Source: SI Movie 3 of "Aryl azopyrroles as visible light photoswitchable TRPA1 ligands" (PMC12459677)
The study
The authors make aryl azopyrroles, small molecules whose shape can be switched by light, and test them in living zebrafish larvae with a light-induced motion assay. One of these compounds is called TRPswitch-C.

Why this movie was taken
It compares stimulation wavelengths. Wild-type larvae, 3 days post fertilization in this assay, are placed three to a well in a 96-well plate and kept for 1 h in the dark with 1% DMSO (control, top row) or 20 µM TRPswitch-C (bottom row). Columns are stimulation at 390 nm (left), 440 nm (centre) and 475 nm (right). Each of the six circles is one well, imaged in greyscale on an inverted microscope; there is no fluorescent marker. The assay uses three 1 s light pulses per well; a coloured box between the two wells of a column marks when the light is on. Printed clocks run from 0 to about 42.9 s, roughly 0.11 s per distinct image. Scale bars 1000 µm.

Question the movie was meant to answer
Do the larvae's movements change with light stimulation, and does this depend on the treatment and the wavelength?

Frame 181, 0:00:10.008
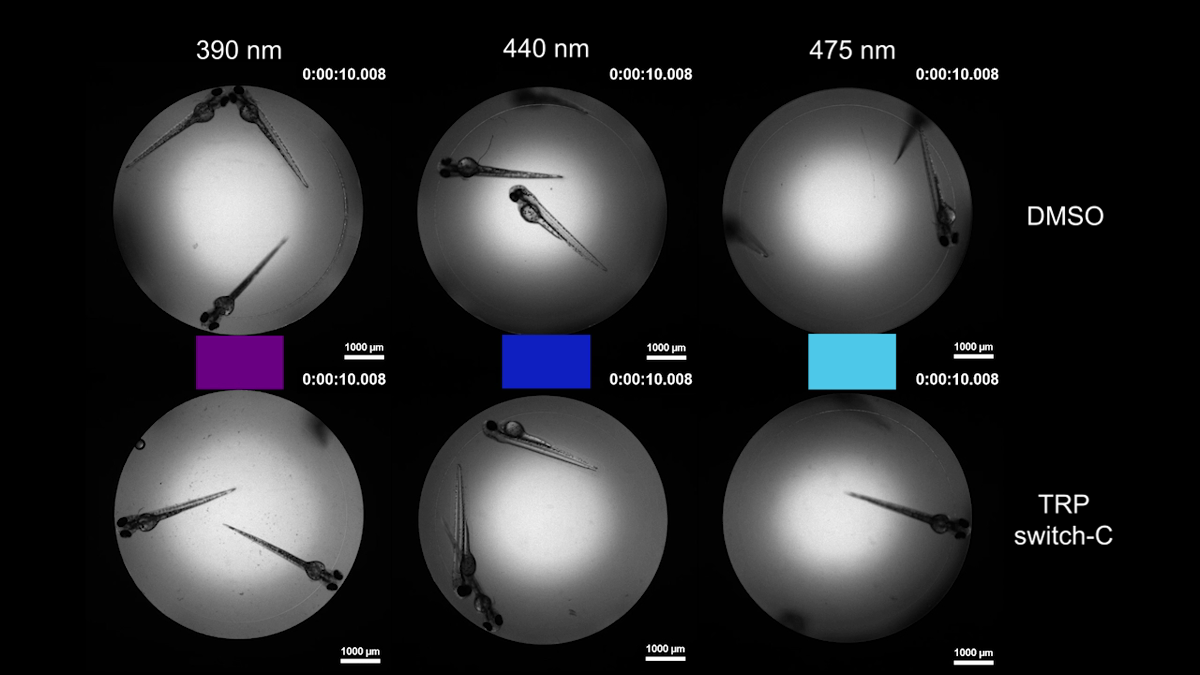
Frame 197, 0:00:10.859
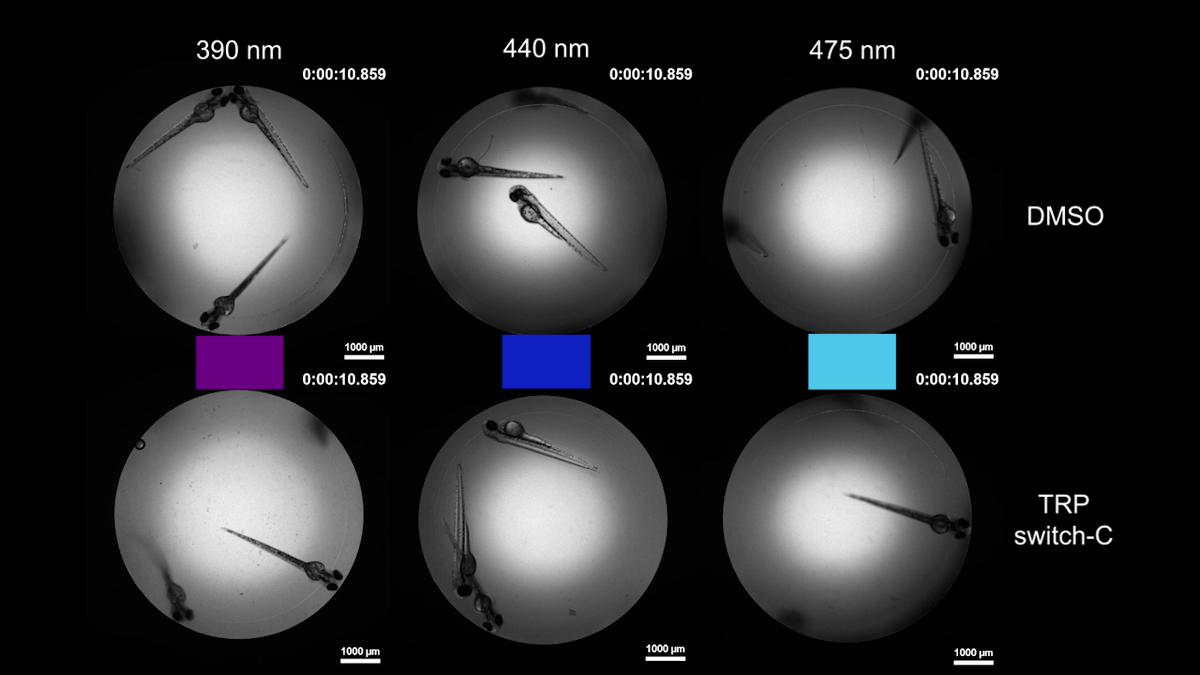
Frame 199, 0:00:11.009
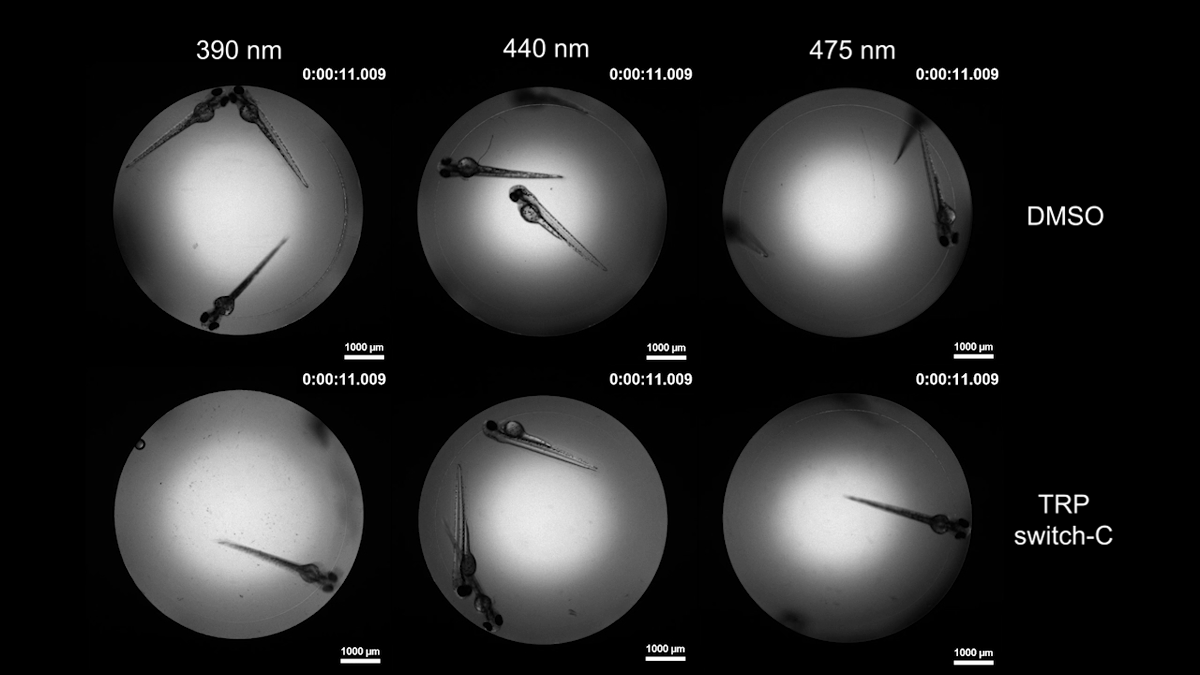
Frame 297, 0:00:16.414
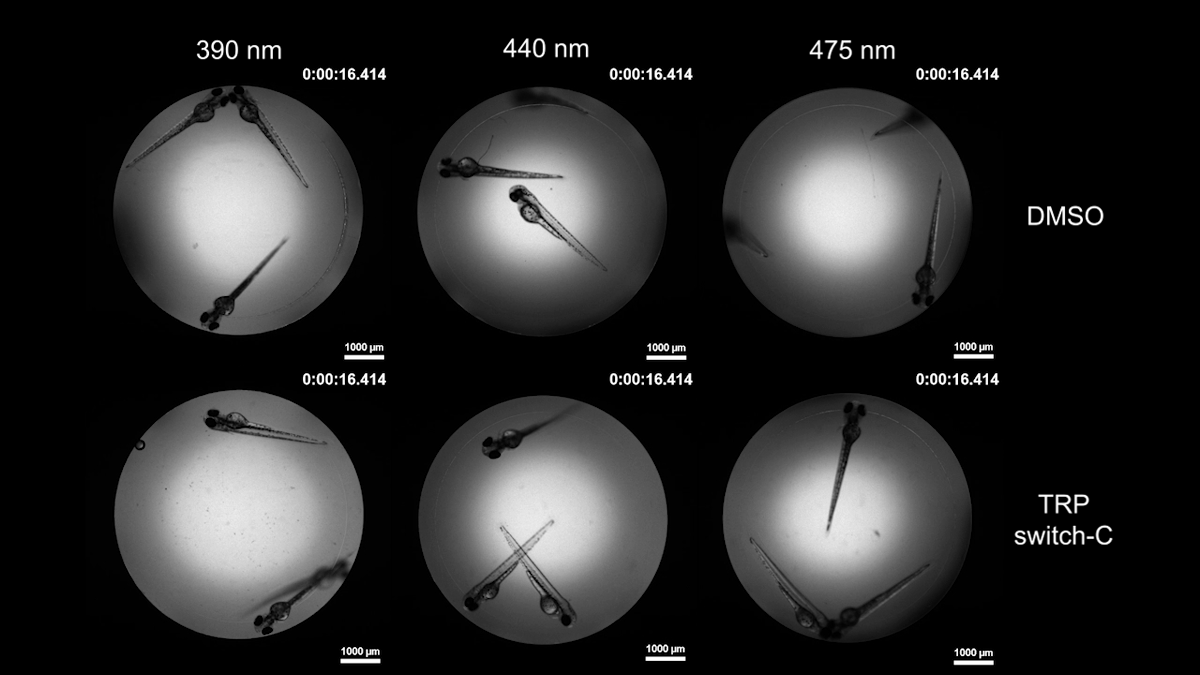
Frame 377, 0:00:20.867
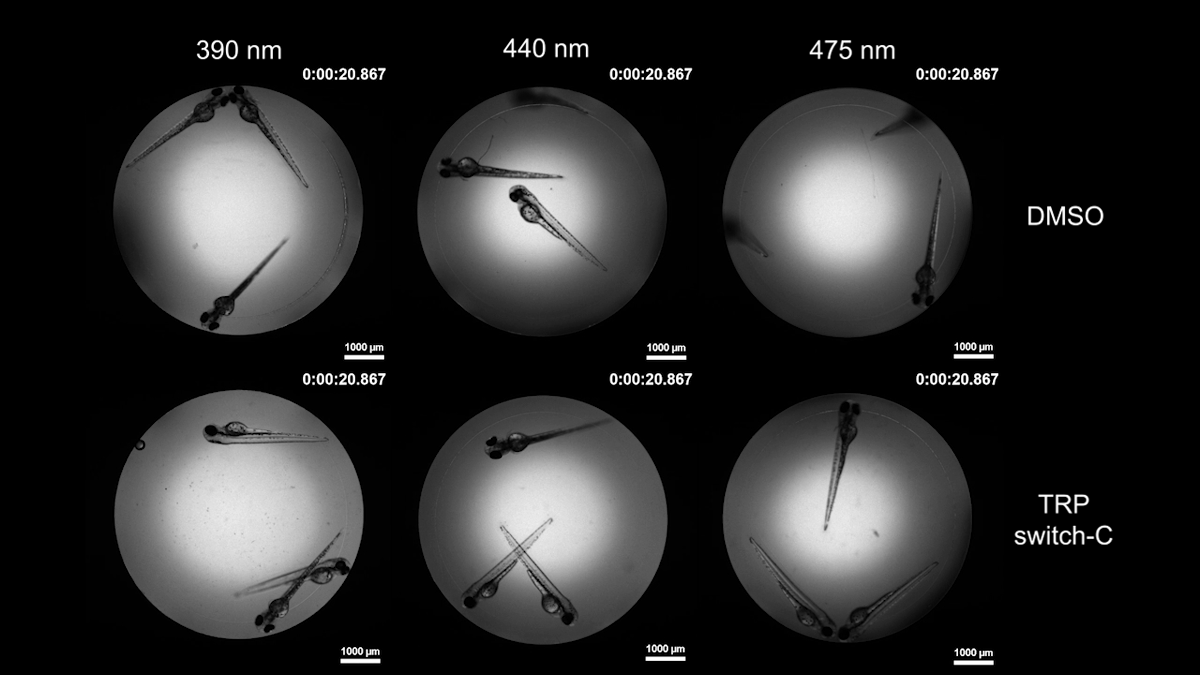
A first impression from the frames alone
Motor onset falls near or after light-off, not at light-on, and many larvae first swim with no stimulus present. Seen: no treated larva moves in roughly the first half second of any pulse. First movement at 390 nm comes about 0.5-1.0 s after onset. The 440 nm well starts about 0.4 s after light-off at pulse 1, around light-off at pulse 2 and about 0.1 s after light-off at pulse 3. The 475 nm well starts clearly after light-off at pulses 1 and 3. Known: fast startle latencies in larvae are tens of milliseconds, so this is not a reflex to light onset. Inference: three readings compete. Active isomer may accumulate slowly to a channel threshold. A persistent isomer may keep driving sensory neurons after the pulse. Some onsets may instead be triggered by light-off itself, for example because the light both makes and removes active isomer or briefly suppresses the circuit. Because every pulse lasts 1 s, a latency of about 1 s cannot be told from an off-response here.

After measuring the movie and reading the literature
Drugged fish swim about a second after light
In four wells of zebrafish larvae given a light-switched TRPA1 drug, none of ten well-and-flash trials began with swimming in the first half second of light, and at the two longer wavelengths six of seven began at or after the flash ended, perhaps because weak light builds up active drug slowly, a cause not tested here.

What cannot be settled comes first: no movie here varies pulse length over several wells at one wavelength, so the cause of the delay is untested. The timing itself holds. In 10 well-pulses from 4 treated wells, none began in the first half second of light. At 440 and 475 nm, 6 of 7 began at or after light-off; at 390 nm, 3 of 3 began before it. From light-on, first movement came at 0.65, 0.85 and 0.85 s (390 nm), 1.4, 1.0 and 1.1 s (440 nm) and about 1.8, 0.85 and 1.55 s (475 nm). Well brightness steps with the coloured box, so the stimulus mark is sound. The reader omitted the 475 nm start just before light-off at pulse 2.

SI Movie 4 contains a 2 s pulse at 475 nm. Its treated larvae are still throughout and erupt about 0.1 s after the light ends. This favours an off-response. But against the first 1 s pulse at 475 nm, delay from light-on changes little (about 1.8 to 2.1 s) and delay from light-off changes more (0.8 to 0.1 s). One well and one pulse each do not decide. The untreated 2 s well also begins smaller movements about 0.45 s after light-off, so controls are silent in this movie (9 of 9) but not everywhere.

I favour slow build-up of active drug. The light was only 6-14 µW/mm2. Optovin work on the same channel found millisecond-scale delays at 1.56 mW/mm2 and full responses at 0.21 mW/mm2 for 30 ms. That dose would need about 0.45 s here at 390 nm and 1.07 s at 440 nm (inference; different ligand). The active isomer lasts 70 min in DMSO, so late swimming is no surprise. In the one treated heart shown, beating falls within 0.4-0.9 s of violet light, still on.

Against this: the 2 s well; latencies that do not shorten as isomer should accumulate (390 nm lengthens); and 475 nm matching 390 nm at pulse 2, when three wells start nearly together. Light-held inhibition with release is known in embryos carrying anion channels but is not measured here. Filter-switch startle also remains.

The paper plots one violet trace rising near the pulse's end and 5 s averages; I found no discussion of onset. Its SI Movie 4 '1 s, 475 nm' treated well is the recording shown as 390 nm in Movie 3 (r 0.997), so the displayed duration comparison is unsafe.

The deciding test: 0.5, 1, 2 and 4 s pulses at 475 nm, single larvae, fast filming.

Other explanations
(1) Light-off as trigger in drugged larvae (light charges the drug but suppresses movement, then releases it): about 20%, untested. FOR: 2 s well starts 0.1 s after off; 440 nm pulses 2 and 3 within 0.1 s of off. AGAINST: 4 of 10 well-pulses start before off (390 nm 3, 475 nm 1); 3 of 10 start 0.4-0.8 s late; the heart responds in the light. (2) Native response to light or light-off that the drug amplifies: about 8%. FOR: the 2 s DMSO well moves from 0.45 s after off (1 of 4 distinct WT DMSO wells). AGAINST: 9 of 9 DMSO well-pulses in this movie silent; that movement is later and smaller, and may be spontaneous. (3) Filter switching startles sensitised larvae: about 7%. FOR: filters differ during stimulation. AGAINST: no response at light-on, 0 of 10; late onsets. (4) One larva's burst sets off neighbours: explains synchrony within wells, not first onset. (5) Box or clock misplacement: under 5%; brightness steps agree.

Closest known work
Nearest opened: PMC5605526 (passages): 3 dpf larvae, Trpa1b, 1 s pulses; optovin at 1.56 mW/mm2 gives millisecond-scale delay, equal for 30 and 1000 ms pulses; response probability rises with duration and intensity; movement outlasts light by about 1.5-6.5 s. What is left as new: the roughly 0.65-2.1 s start with TRPswitch-C under about 100-fold weaker light, in 4 wells. PMC5670698 (passages): anion-channelrhodopsin embryos are inhibited in light and move more at offset; resembles rival 1 but needs a transgene and no TRPA1. Abstract only: PMC4436576, larval swim latencies above 1.5 s to visual motion; PMC5267475, light loss drives larval swimming, relevant to rival 2. Friedmann spinal-opsin and original TRPswitch-A/B papers searched for, not found in the open set, not read.

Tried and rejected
Irregular clock gaps as a filter-switch pause: they fit 20-to-18 fps frame dropping. Frame blending as the cause of ghosted larvae at frame 395: not settled (box does not fade but may be an overlay; clock test uninformative); it would shift that onset by at most one sample. SI Movie 4 '1 s' column as a 475 nm repeat: it is the 390 nm well. Automatic edge-of-well objects were shading and ignored. First registration script returned nothing and was rerun. Not run: frame-by-frame onset in trpa1b mutants, and calls at odd decoded frames missing from the main movie.

